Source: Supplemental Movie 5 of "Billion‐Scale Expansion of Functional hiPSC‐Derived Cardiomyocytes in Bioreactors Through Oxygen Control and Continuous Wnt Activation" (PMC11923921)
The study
The authors culture cardiomyocytes differentiated from human induced pluripotent stem cells (hiPSC-CM) as 3D aggregates in stirred-tank bioreactors, and test how a Wnt pathway activator (CHIR99021) and the dissolved oxygen level affect them.

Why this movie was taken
It documents the live aggregates at the end of one culture condition. Cells were inoculated as single cells in a 0.2 L bioreactor. CHIR99021 (2 µM) was added after 24 h and perfused from day 2; from day 2 oxygen was also held at 10% O2. The movie shows cells after 11 days. It is a single greyscale transmitted-light view with no fluorescent marker visible. Scale bar 200 µm. There is no printed clock; frame interval, playback speed and which hiPSC line was used are not stated.

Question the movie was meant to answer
What do the hiPSC-CM aggregates look like after this culture, and what activity, if any, do they show?

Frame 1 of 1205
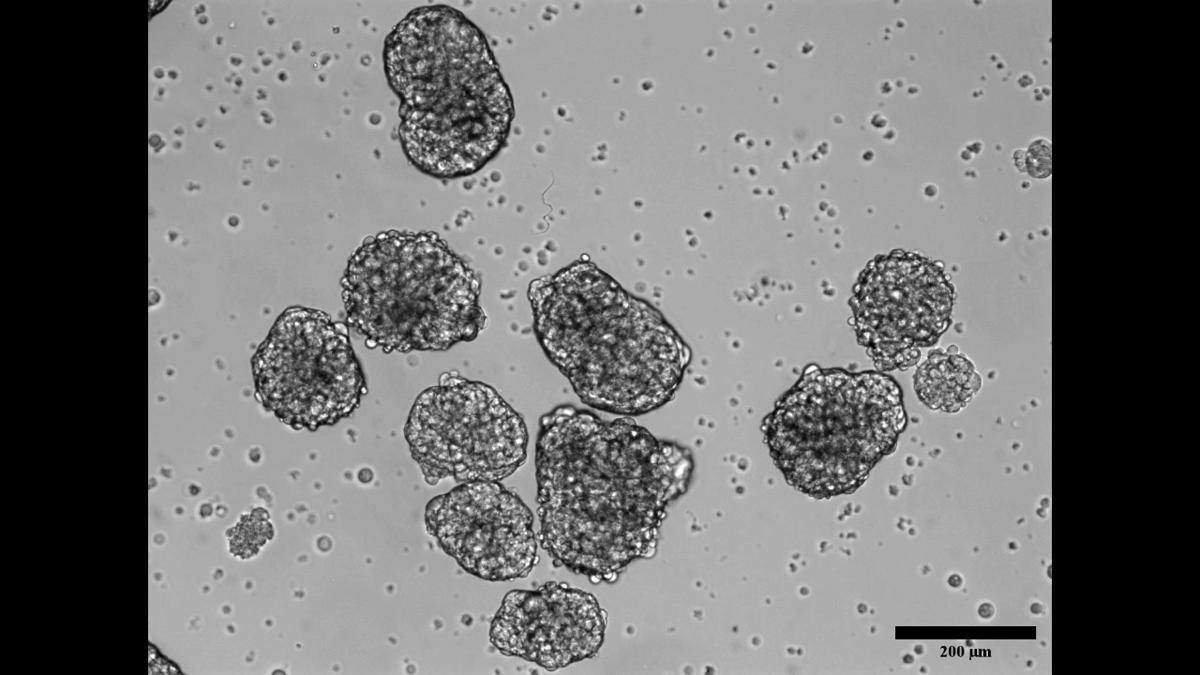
The cardiomyocytes have been rebuilt from single cells into compact three-dimensional tissues: after 11 days, most sit in rounded or oval aggregates roughly 150–270 µm long, alongside a few clusters under 100 µm. In such aggregates, cadherin junctions generally hold the cells together and gap junctions couple them electrically. If a pacemaking cell fires, calcium enters and triggers further release from the sarcoplasmic reticulum, myosin pulls on actin, and the whole aggregate can shorten as one unit. CHIR99021 inhibits GSK3, which stabilises β-catenin and can push immature cardiomyocytes back into the cell cycle; lower oxygen may favour this by limiting oxidative stress. The movie can test whether the treated cells still contract, but not whether they divided.

The aggregates differ in compaction. Some have smooth, taut outlines, while others carry rounded cells bulging from the surface, perhaps loosely attached, newly joined or dying. The waisted aggregate looks like two that are fusing, and several others touch, so collisions as well as proliferation could have increased their size. Darker centres fit greater thickness and do not by themselves show necrosis. Scattered single cells and small fragments suggest incomplete incorporation, shedding or some death. One still frame cannot reveal beating.

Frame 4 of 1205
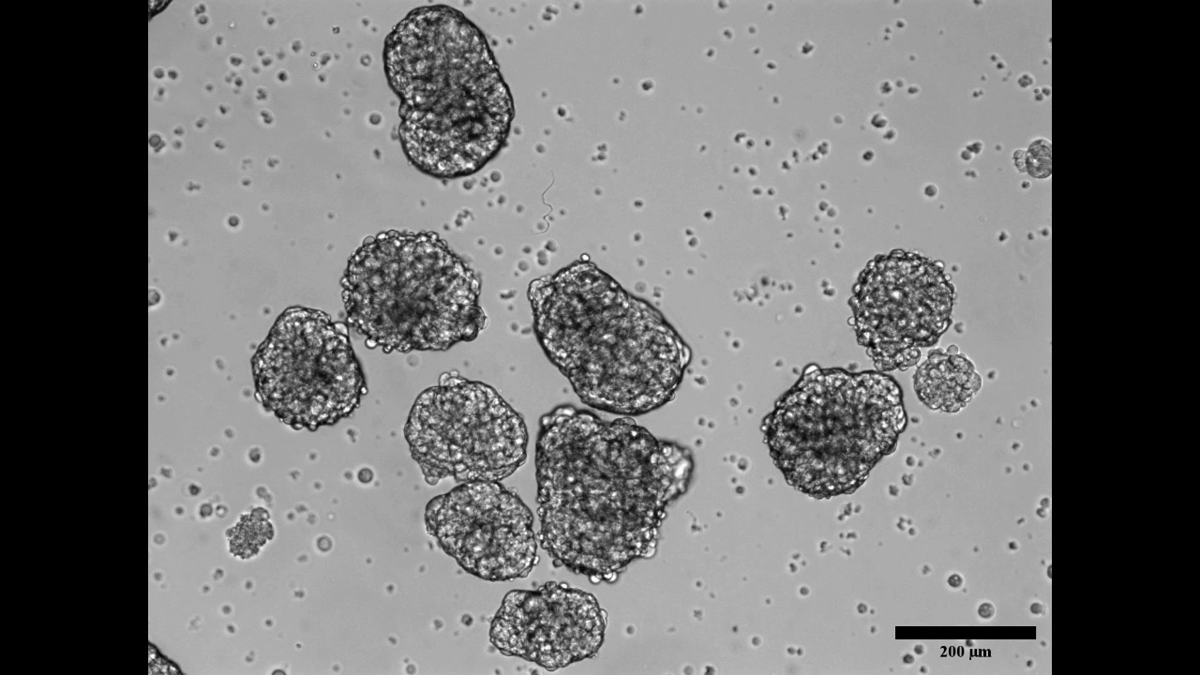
The aggregates give no information about contraction yet, because the microscope image has not been renewed: frames 1 to 4 repeat one acquired picture, and new pictures arrive only about every fourth frame. The unchanged length, outline and internal texture of the central aggregate, its neighbours and the loose cells therefore cannot be read as relaxed muscle.

The picture still gives a reference shape. If the cardiomyocytes are electrically active, the relaxed phase between beats is when cytosolic calcium is low and few myosin heads can bind actin, and in other hiPSC-CM cultures it commonly lasts a second or more. A real beat should distort an aggregate's edge and internal texture together, then let both return.

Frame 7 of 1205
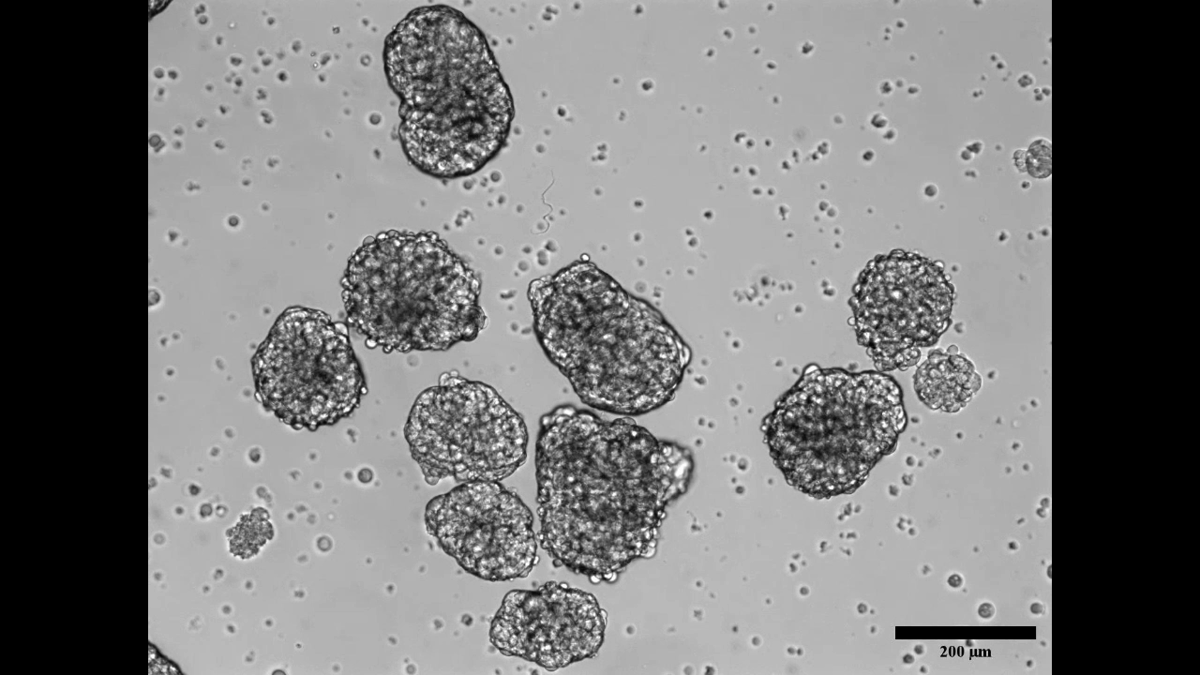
The aggregates remain at rest: none shortens or shifts its internal texture. The two neighbouring aggregates that nearly touch keep the same outlines, the same narrow contact and the same rounded surface cells, so neither visibly pulls on the other. The waisted aggregate also holds its shape, as expected over so short a stretch, because fusion of cardiac aggregates generally takes hours.

The stillness now spans six frame steps, which still fits a pause between beats, with calcium probably held low by the sarcoplasmic reticulum pump and the sodium–calcium exchanger. It fits equally well with aggregates that are not beating spontaneously, and without a known frame interval the two cannot yet be separated.

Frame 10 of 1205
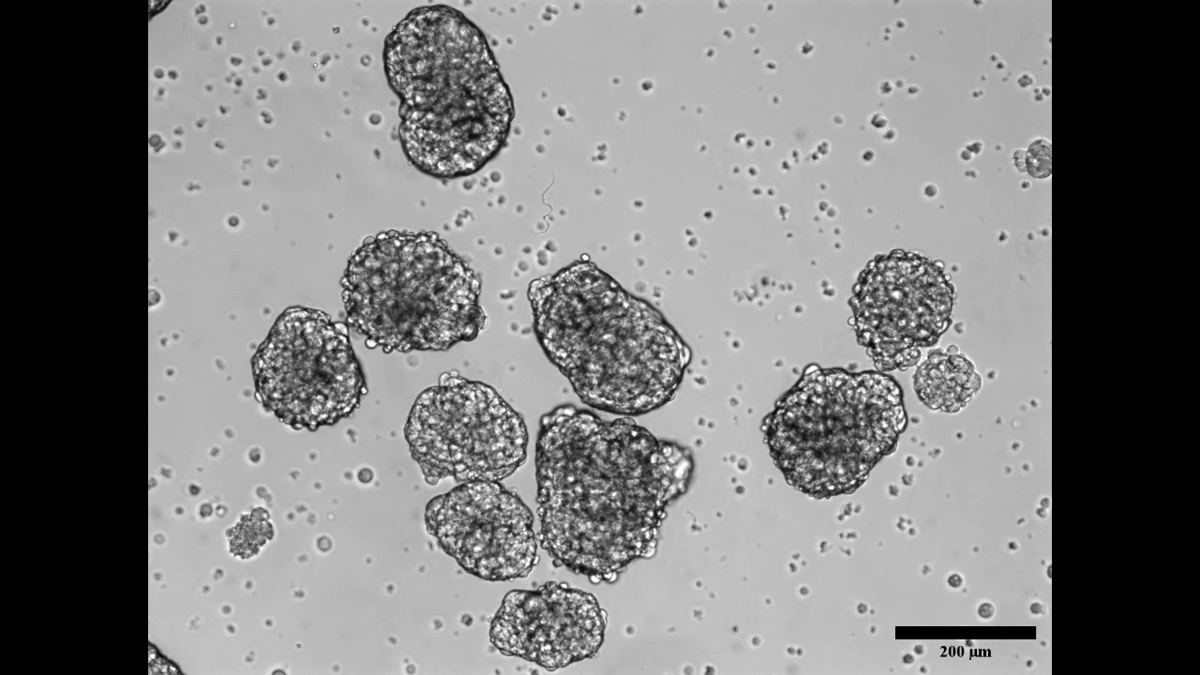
The cardiomyocyte aggregates are still mechanically quiet. On the side of the field with three neighbouring aggregates, the largest keeps its outline and the dark and bright texture inside it. The small, loosely packed cluster beside it also holds its shape, with its rounded surface cells in the same places, so I see no shortening that exceeds frame-to-frame flicker.

What the longer pause adds is that it is shared by every aggregate in view. Separate aggregates have no common pacemaker, and in other hiPSC-CM cultures they often beat at their own rates and out of phase. If many of these were beating often, one would be increasingly likely to be caught contracting. None has been so far, which suggests that these frames cover only a brief time, that beats are infrequent, or that contractions are too weak to see here. Nine frame steps out of 1205 cannot decide between these.

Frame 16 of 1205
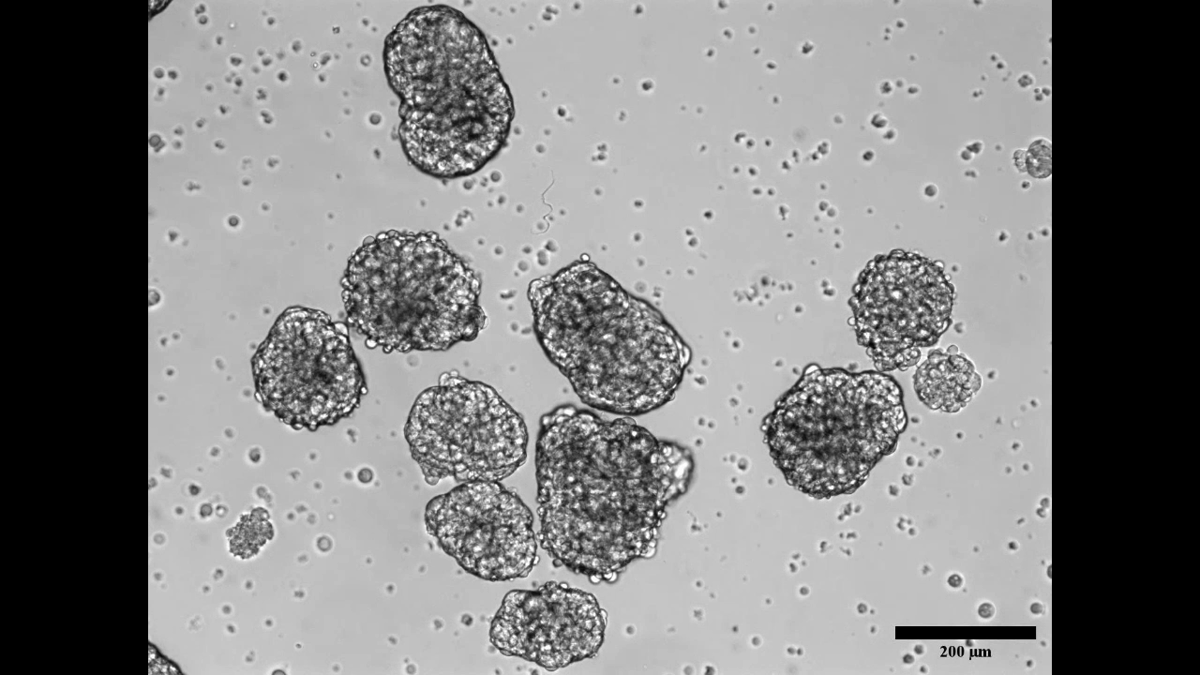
The cardiomyocyte aggregates show no contraction here. The largest of the three neighbouring aggregates keeps its notched edge and internal texture. The small cluster beside it keeps its narrow gap and its rounded surface cells, so any force its cells produce is too weak or too brief to appear.

The loose cells and fragments add a separate check. They also hold their places around the aggregates, so neither strong medium flow nor a strongly beating neighbour is visibly pushing them. Some aggregates, including the largest of these three, nevertheless shift as whole bodies by up to about 0.4 µm over the opening frames, as tissue resting loosely on the dish could do. A later beat would therefore have to distort an aggregate internally, not merely displace it. The stillness still fits relaxed muscle between beats, with myosin largely kept off actin by low calcium, or tissue that is not firing.

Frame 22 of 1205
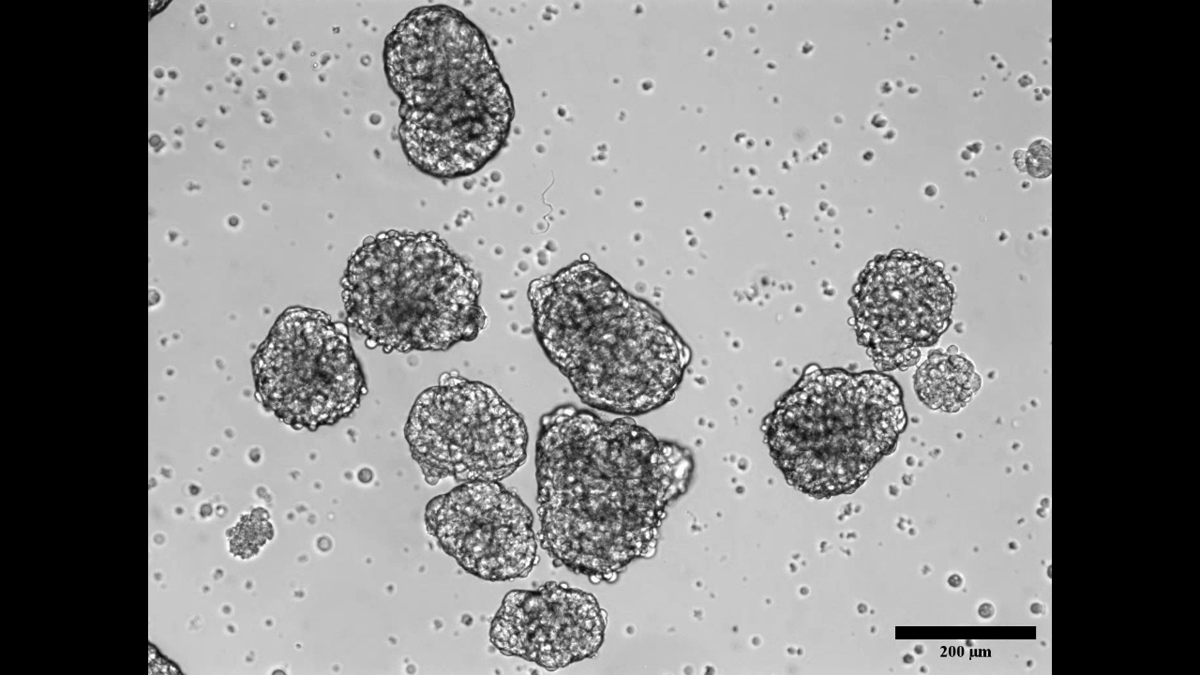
The cardiomyocyte aggregates remain mechanically quiet. The large notched aggregate and its two neighbours keep their outlines, internal texture and narrow gaps, and the waisted aggregate neither shortens nor bends at its neck. If any pacemaking cells are firing, the resulting contraction is too small or too brief to see in the frames compared.

The pause now spans 21 frame steps. At ordinary video rates this would be under a second or so, shorter than many beat intervals in other hiPSC-CM cultures, but the interval here is unknown. The stillness therefore weighs only slightly against frequent, strong beating, and it says nothing about whether CHIR99021 or 10% oxygen has reduced contractility. Sarcomeres could be sparse or immature in cells pushed toward proliferation, but that remains a guess, because this transmitted-light view does not resolve them.

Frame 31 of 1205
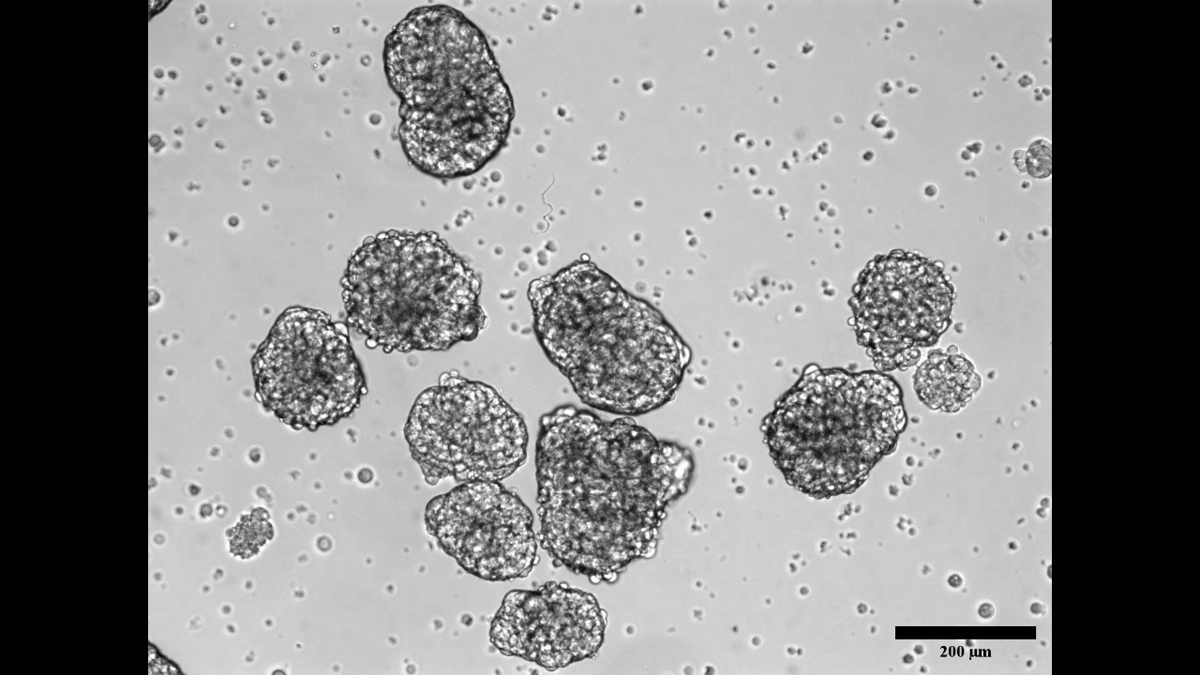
The cardiomyocyte aggregates stay mechanically quiet, and no beat appears in this interval. The two nearly touching aggregates on the side away from the small cluster make a sensitive test. A rounded surface cell sits in their narrow contact, so shortening of either aggregate should pull on that cell or change the gap, yet the cell, the gap and the texture on both sides show no visible change.

Because neither partner contracts, their contact is not put under load, and its strength cannot be judged. Whether gap junctions have formed across it cannot be seen either; only a beat passing between the two, or failing to, would suggest an answer.

The pause now covers 30 frame steps, still a small part of the movie. It fits relaxed muscle between infrequent beats as well as tissue that is not firing, so it does not yet show an effect of CHIR99021 or 10% oxygen on contraction.

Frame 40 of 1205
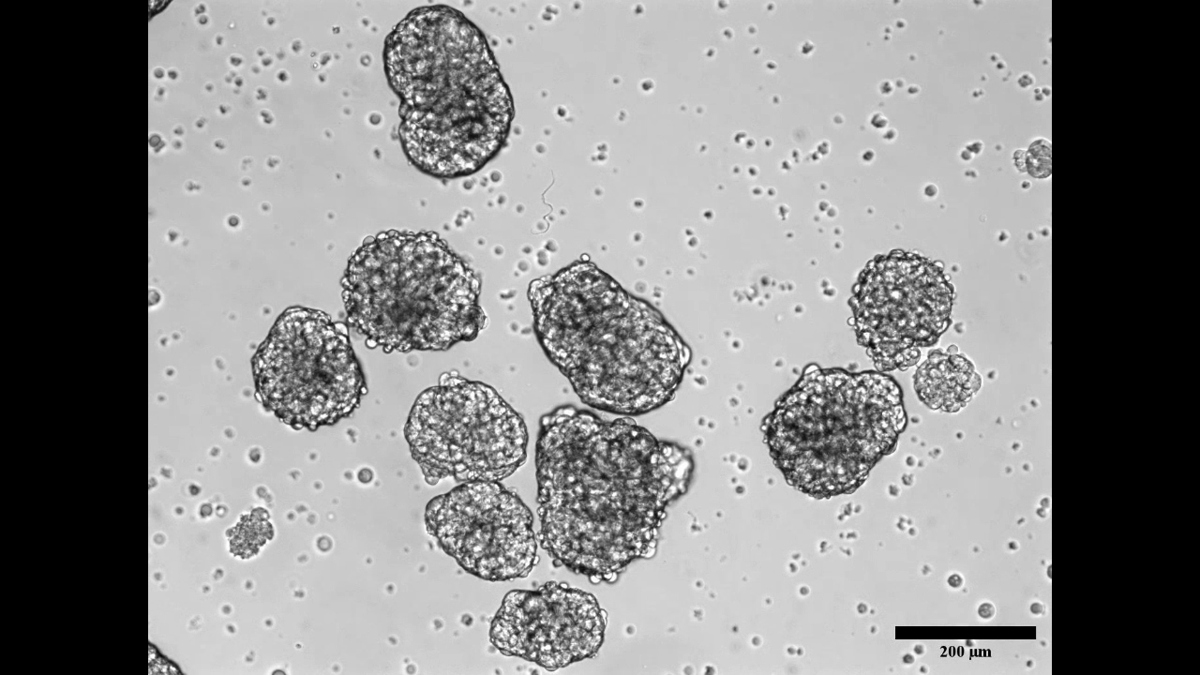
The cardiomyocyte aggregates show no beat through 39 frame steps. The large notched aggregate keeps its outline and internal texture. The round aggregate above it, with a looser lobe of cells at its base, only wavers as a body by a few tenths of a micrometre. That lobe is probably a smaller cluster caught partway through joining, with fewer or less tightened cadherin contacts than the body. It would be expected to swing or stretch against the body if the aggregate shortened, and it does not.

The small, thinner cluster beside them wavers by a similar amount without an obvious twitch. By contrast, the waisted aggregate moves less than 0.1 µm, so this tremor belongs to particular aggregates rather than to the microscope. Passive rocking of loosely resting tissue is the likelier reading, although very weak contraction is possible. This still fits rest between infrequent beats or tissue that is not firing, and leaves any effect of CHIR99021 or 10% oxygen on contraction open.

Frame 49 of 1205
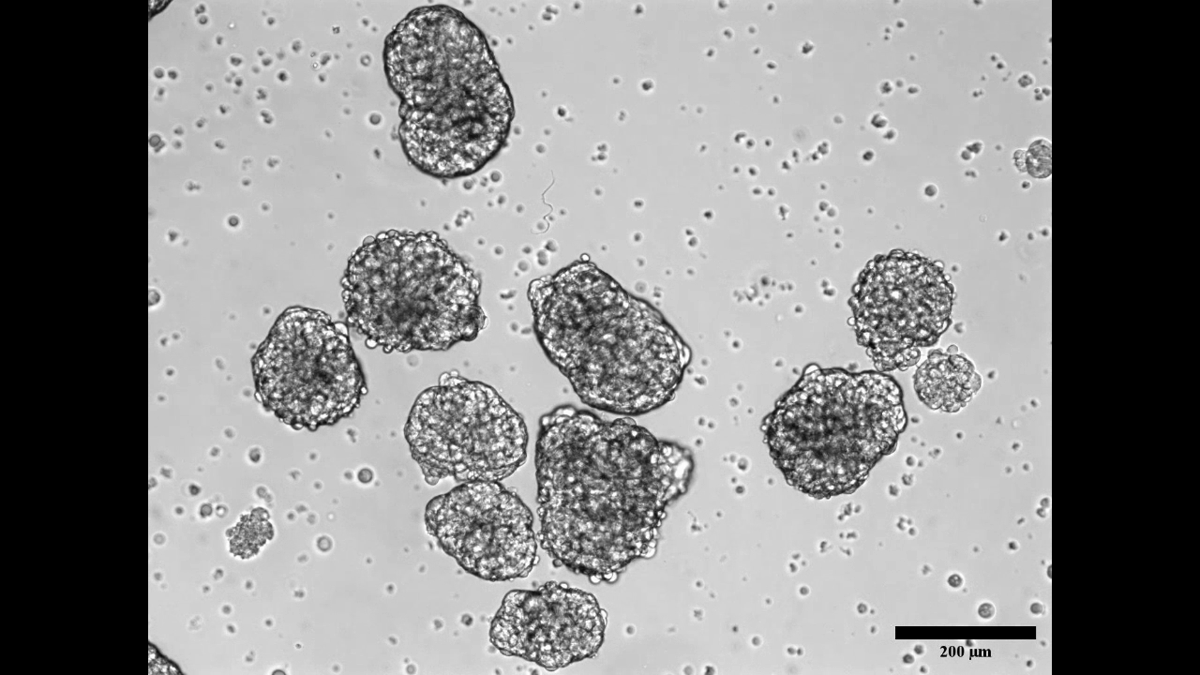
The cardiomyocyte aggregates remain mechanically quiet, now through 48 frame steps, with no beat in the frames compared. The large notched aggregate keeps its outline and internal texture, including the rounded cell at its upper edge. The thin, translucent flap on the side of the large central aggregate also stays put. That flap is probably loosely packed cells or a partly attached cluster, so it should be pulled along if the body beneath it shortened.

The lack of slow change is also informative: no aggregate visibly creeps into a tighter shape, which argues against a sustained contraction developing over this interval. A steady contracture already present before the movie began would look just as still, however, so calling this tissue relaxed remains an inference. Rest between infrequent beats and absence of spontaneous firing are still both possible.

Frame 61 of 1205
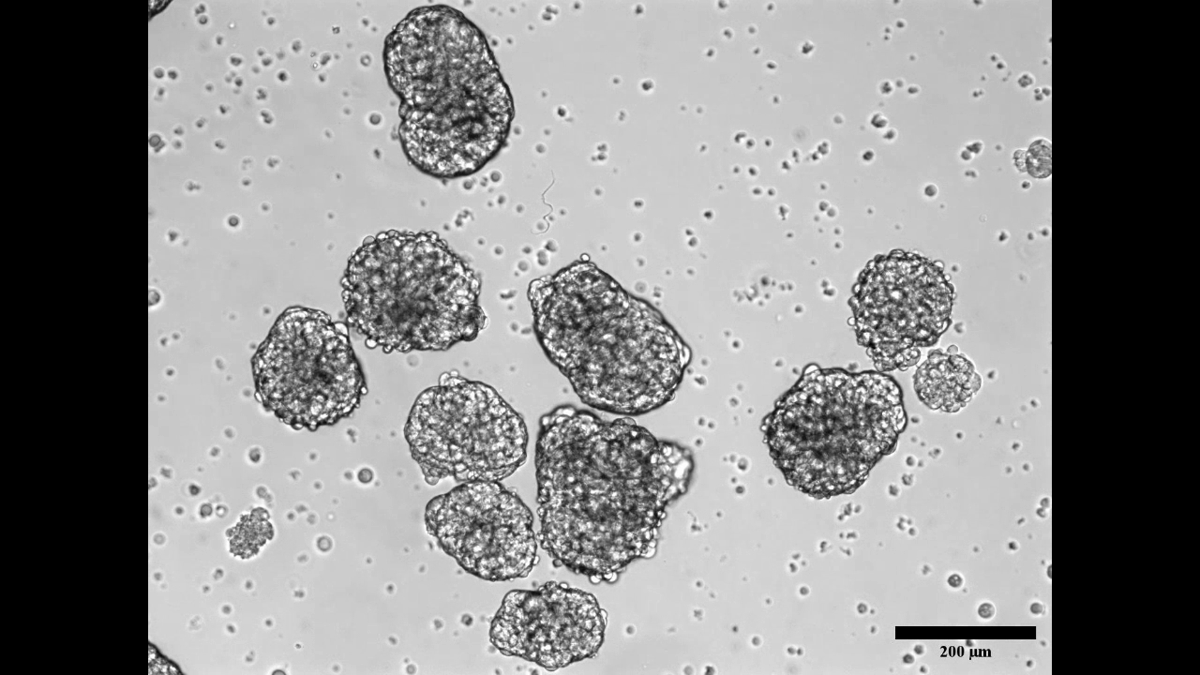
The cardiomyocyte aggregates remain mechanically quiet through 60 frame steps, with no beat in the frames compared. The large central aggregate keeps its length, its internal texture and the narrow gap to the aggregate below it. The single rounded cell perched on its tip also stays in place, though shortening along the long axis should have carried that cell inward.

The pause is beginning to carry more weight. If the movie was recorded and plays at ordinary video rate, it now lasts about two seconds, long enough to catch a beat in many spontaneously active hiPSC-CM cultures, especially with about a dozen aggregates in view. Slow or absent pacemaking is therefore somewhat favoured over frequent, strong beating. The cause remains open: immature or dedifferentiated cells after CHIR99021 are possible, but cooling on the microscope stage would also slow pacemaking. The unknown frame interval keeps this provisional.

